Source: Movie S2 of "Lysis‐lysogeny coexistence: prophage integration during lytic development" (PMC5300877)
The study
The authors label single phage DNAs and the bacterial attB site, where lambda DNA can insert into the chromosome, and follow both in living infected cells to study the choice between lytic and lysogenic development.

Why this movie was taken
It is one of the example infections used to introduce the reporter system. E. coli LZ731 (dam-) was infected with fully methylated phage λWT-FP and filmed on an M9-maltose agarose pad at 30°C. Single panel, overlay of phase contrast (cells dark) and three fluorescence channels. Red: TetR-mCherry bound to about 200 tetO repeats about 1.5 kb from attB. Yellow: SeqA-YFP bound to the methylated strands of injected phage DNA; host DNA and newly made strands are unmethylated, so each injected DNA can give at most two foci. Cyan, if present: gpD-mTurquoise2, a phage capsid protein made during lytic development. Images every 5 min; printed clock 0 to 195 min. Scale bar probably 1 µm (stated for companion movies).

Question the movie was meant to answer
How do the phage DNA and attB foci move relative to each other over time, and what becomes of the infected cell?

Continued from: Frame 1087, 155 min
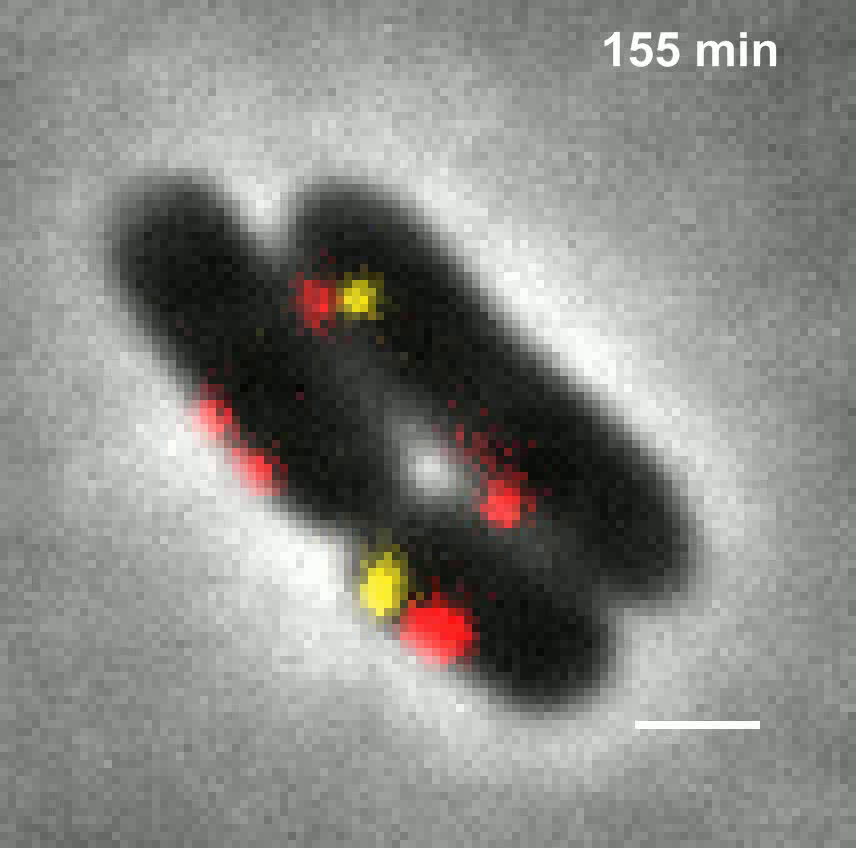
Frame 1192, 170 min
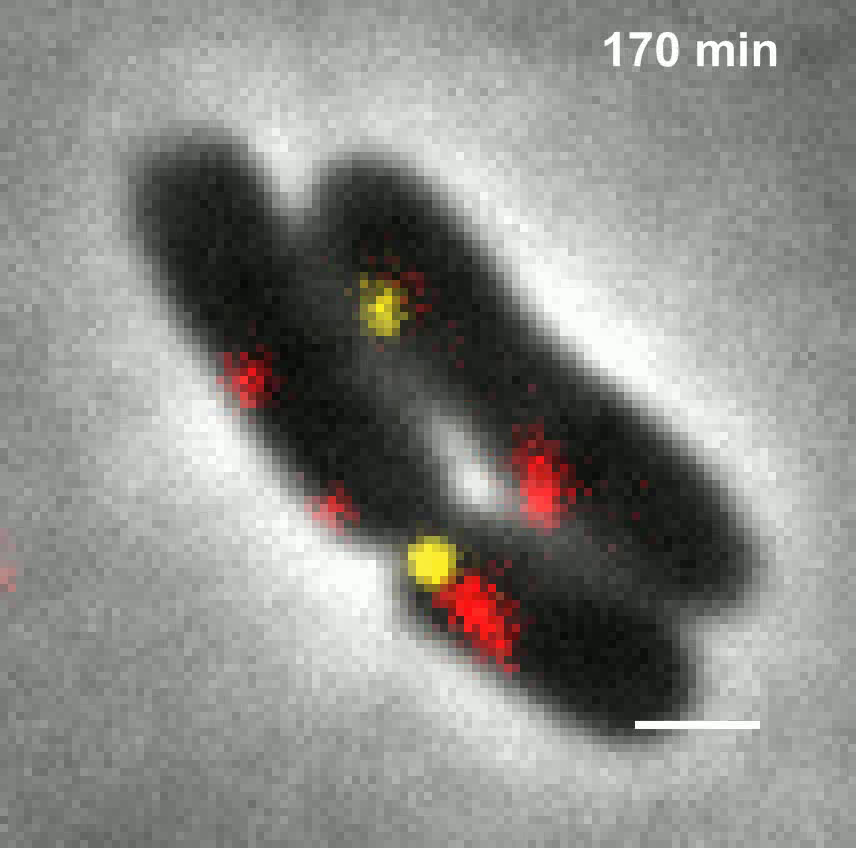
The notched daughter is advancing toward division, with its phage DNA beside the closing septum. The cell lengthens by roughly 0.6 µm and its midcell constriction becomes clearer. The close attB pair in one half separates steadily, from about 0.55 to 1.0 µm by 160 min and 1.25 µm by 170 min, so its earlier approach was temporary. In the other half, TetR becomes elongated by 170 min, perhaps as replicated sisters begin to part.

The bright SeqA-marked DNA stays 0.45–0.6 µm from that locus, just on its side of the constriction. As in the first division, marked DNA lingers near the septum rather than moving outward with a sister attB; possibly crowding by the segregating nucleoids leaves it there.

In the neighbour, phage DNA remains about 0.3 µm from a dim attB, partly overlapping it, but by 170 min the locus lies on its opposite side. They may be associated or confined together; integration remains unproven. Continued growth without clear gpD still gives no sign of lysis.

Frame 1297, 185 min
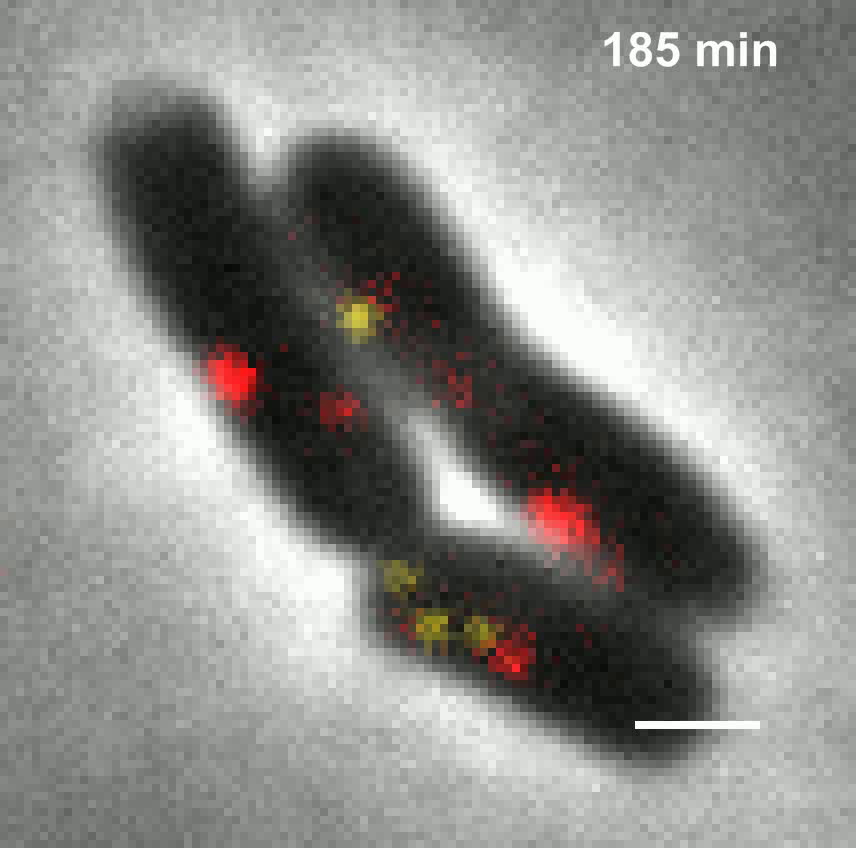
The bright phage DNA focus in the constricted cell was probably a cluster, and it now comes apart while the septum closes. SeqA still shows one bright, elongating focus at 175 min, a streak by 180 min and three dim foci across about 0.8 µm by 185 min. One genome supplies only two marked strands, so if each spot is a strand this cell holds strands from at least two. With the neighbour's focus the total is four, matching the count at 55 min and two injected genomes. SeqA signal also falls as the cluster opens, and the neighbour's focus dims too, so part of the dimming is probably defocus or bleaching rather than dispersal.

The constriction deepens and the halves bend, with the marked DNA on one side or, for the outermost focus, at the junction. One future daughter may therefore inherit all of it. The innermost strand lies 0.3 µm from attB, whose elongated TetR signal becomes compact, so separation of its sisters remains unconfirmed. The opposite attB pair spreads to 1.7 µm, then returns to about 0.85 µm.

In the neighbour, which also looks constricted, phage DNA stays 0.2–0.35 µm from a faint attB, and its other attB signal resolves into two. No clear gpD appears.

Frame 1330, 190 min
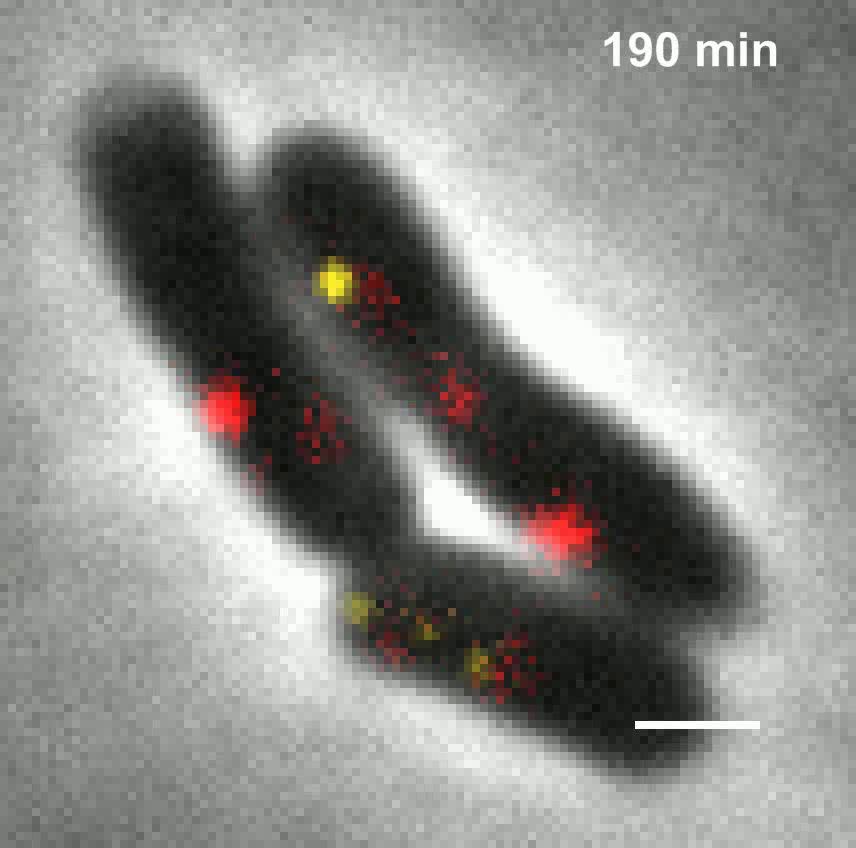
The second division is nearly complete in the constricted cell, and one daughter is set to inherit all its visible marked phage DNA. The halves bend and slip further past each other at the narrow junction, so septation is close to finished, though separation is not certain. The outermost SeqA focus, at the junction before, now lies inside the new pole of the same half as the other two. The other half shows attB but no SeqA, although it could carry unmarked phage copies.

The marked strands keep dispersing, from about 0.8 to 1 µm, as expected if they are not tethered to one another. The innermost stays about 0.3 µm from attB. That TetR signal dims and a second faint one appears about 1 µm away near the new pole, perhaps its sister.

In the neighbour, SeqA brightens and shifts poleward but remains about 0.3 µm from its dim attB, which still fits association or shared confinement. No clear gpD appears, so lysis remains unsupported.

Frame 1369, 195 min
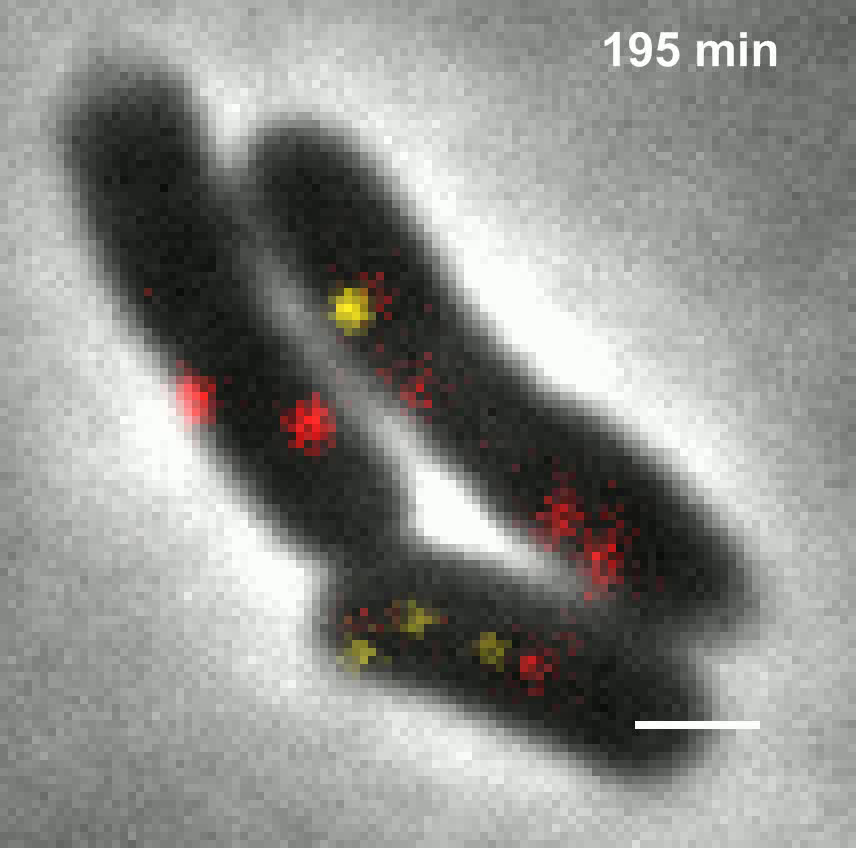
The infected lineage ends the movie growing and dividing, with its marked phage DNA unevenly shared. Of the four present or prospective granddaughters, one holds three SeqA foci and another holds one. The other two show none, as expected when methylated parental strands persist but cannot be copied in a dam- host. The single focus is about three times as bright as each of the three, so it may hold more than one strand, or the dispersed ones may lie out of focus; the strand count is a minimum.

Chromosome replication continues. The neighbour's brightest attB resolves into sisters about 0.5 µm apart, giving two loci in each half. In the daughter with three SeqA foci, the attB pair spreads from about 1 to 1.4 µm, supporting my suggestion that they are sisters.

The dispersed strands still move independently, the innermost one's gap from attB growing from about 0.2 to 0.35 µm. The neighbour's focus behaves differently: it moves back inward yet stays about 0.3 µm from its attB, extending a closeness unbroken since 155 min. That is the best candidate here for phage DNA joined to attB, although proximity alone does not prove integration.

No clear gpD or lysis appears by 195 min. Survival through division favours lysogeny, but an unproductive infection remains possible without a CI or integration readout.

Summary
Known biology: injected λ DNA can replicate and drive lysis, or be silenced by CI and integrate at attB. SeqA-YFP here follows only the methylated parental strands; TetR-mCherry marks attB. At 0 min the cell held one focus of each, about 0.8 µm apart. The phage DNA wandered through its half of the cell, became two-lobed at 5 min and split clearly by 25–30 min, implying phage replication. Probably three foci from 20 min, clearly three at 35 min and four at 55 min, suggest at least two injected genomes. Host attB duplicated from about 20 min, and its sisters segregated as the cell constricted at 65–70 min and nearly divided by 90 min. Both daughters inherited phage DNA and kept growing, total cell area rising nearly fourfold over 195 min. They replicated attB again from 95–115 min and constricted again by 155–170 min. A bright phage DNA cluster beside one septum dispersed by 185 min. By 195 min one present or prospective granddaughter held three marked strands, another held one focus and two showed none. No gpD or lysis appeared.

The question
Before division, marked phage DNA and attB move largely independently: the brightest SeqA focus is within 0.5 µm of attB (the authors' co-localisation distance) at 6 of 15 time points, about what random placement in the cell would give. After 75 min they stay closer. In the daughter with a single SeqA focus the gap is at most 0.5 µm at 20 of 25 time points, against roughly 40% expected by chance. It is broken by an excursion to 0.95 µm at 135 min, then stays 0.2–0.35 µm without a break from 155 to 195 min. The brighter focus in the other daughter is within 0.5 µm at about 60%, with more variable gaps. The infected cell survives, divides and nearly divides again. In the companion lytic and lyso-lysis movies gpD is visible from about 105 and 70 min, so its absence here is informative. Lysogeny is therefore the best-supported fate, and the movie's legend classes it as lysogenic with DNA integration. The frames alone do not prove integration: in the companion λint- infection, phage DNA also stays about 0.3–0.55 µm from attB from 90 to 125 min. The 135 min excursion suggests that this strand was not integrated before then; a later event, or integration of an unmarked copy, remains possible.

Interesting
First, marked phage DNA lingered at the division site in both cycles (70 and 170 min), making inheritance depend on septum placement. In other infections, early phage DNA prefers nucleoid-free zones and avoids attB (PMC7393140), so exclusion by segregating nucleoids is a plausible cause, but no nucleoid marker is present here. Imaging nucleoids with phage DNA across many divisions, and perturbing segregation, would test it.

Second, about three marked strands shared one focus until 175 min, then dispersed by 185 min. Genomes may stay clustered and be released as the cell divides, or SeqA, known to multimerise, may hold them together. SeqA signal also fell by nearly half between 170 and 185 min, so defocus, bleaching or SeqA loss contributes. Moderate confidence in clustering, low in cause; a ParB/parS label or a multimerisation-defective SeqA would help.

Third, attB sisters reapproached after separating: 1 to 0.55 µm by 155 min, and 1.7 to 0.85 µm by 185 min. Loci may be loosely constrained, though defocus or mistaken focus identity could mimic this. Moderate confidence; faster three-dimensional tracking in infected and uninfected cells would show whether infection matters.

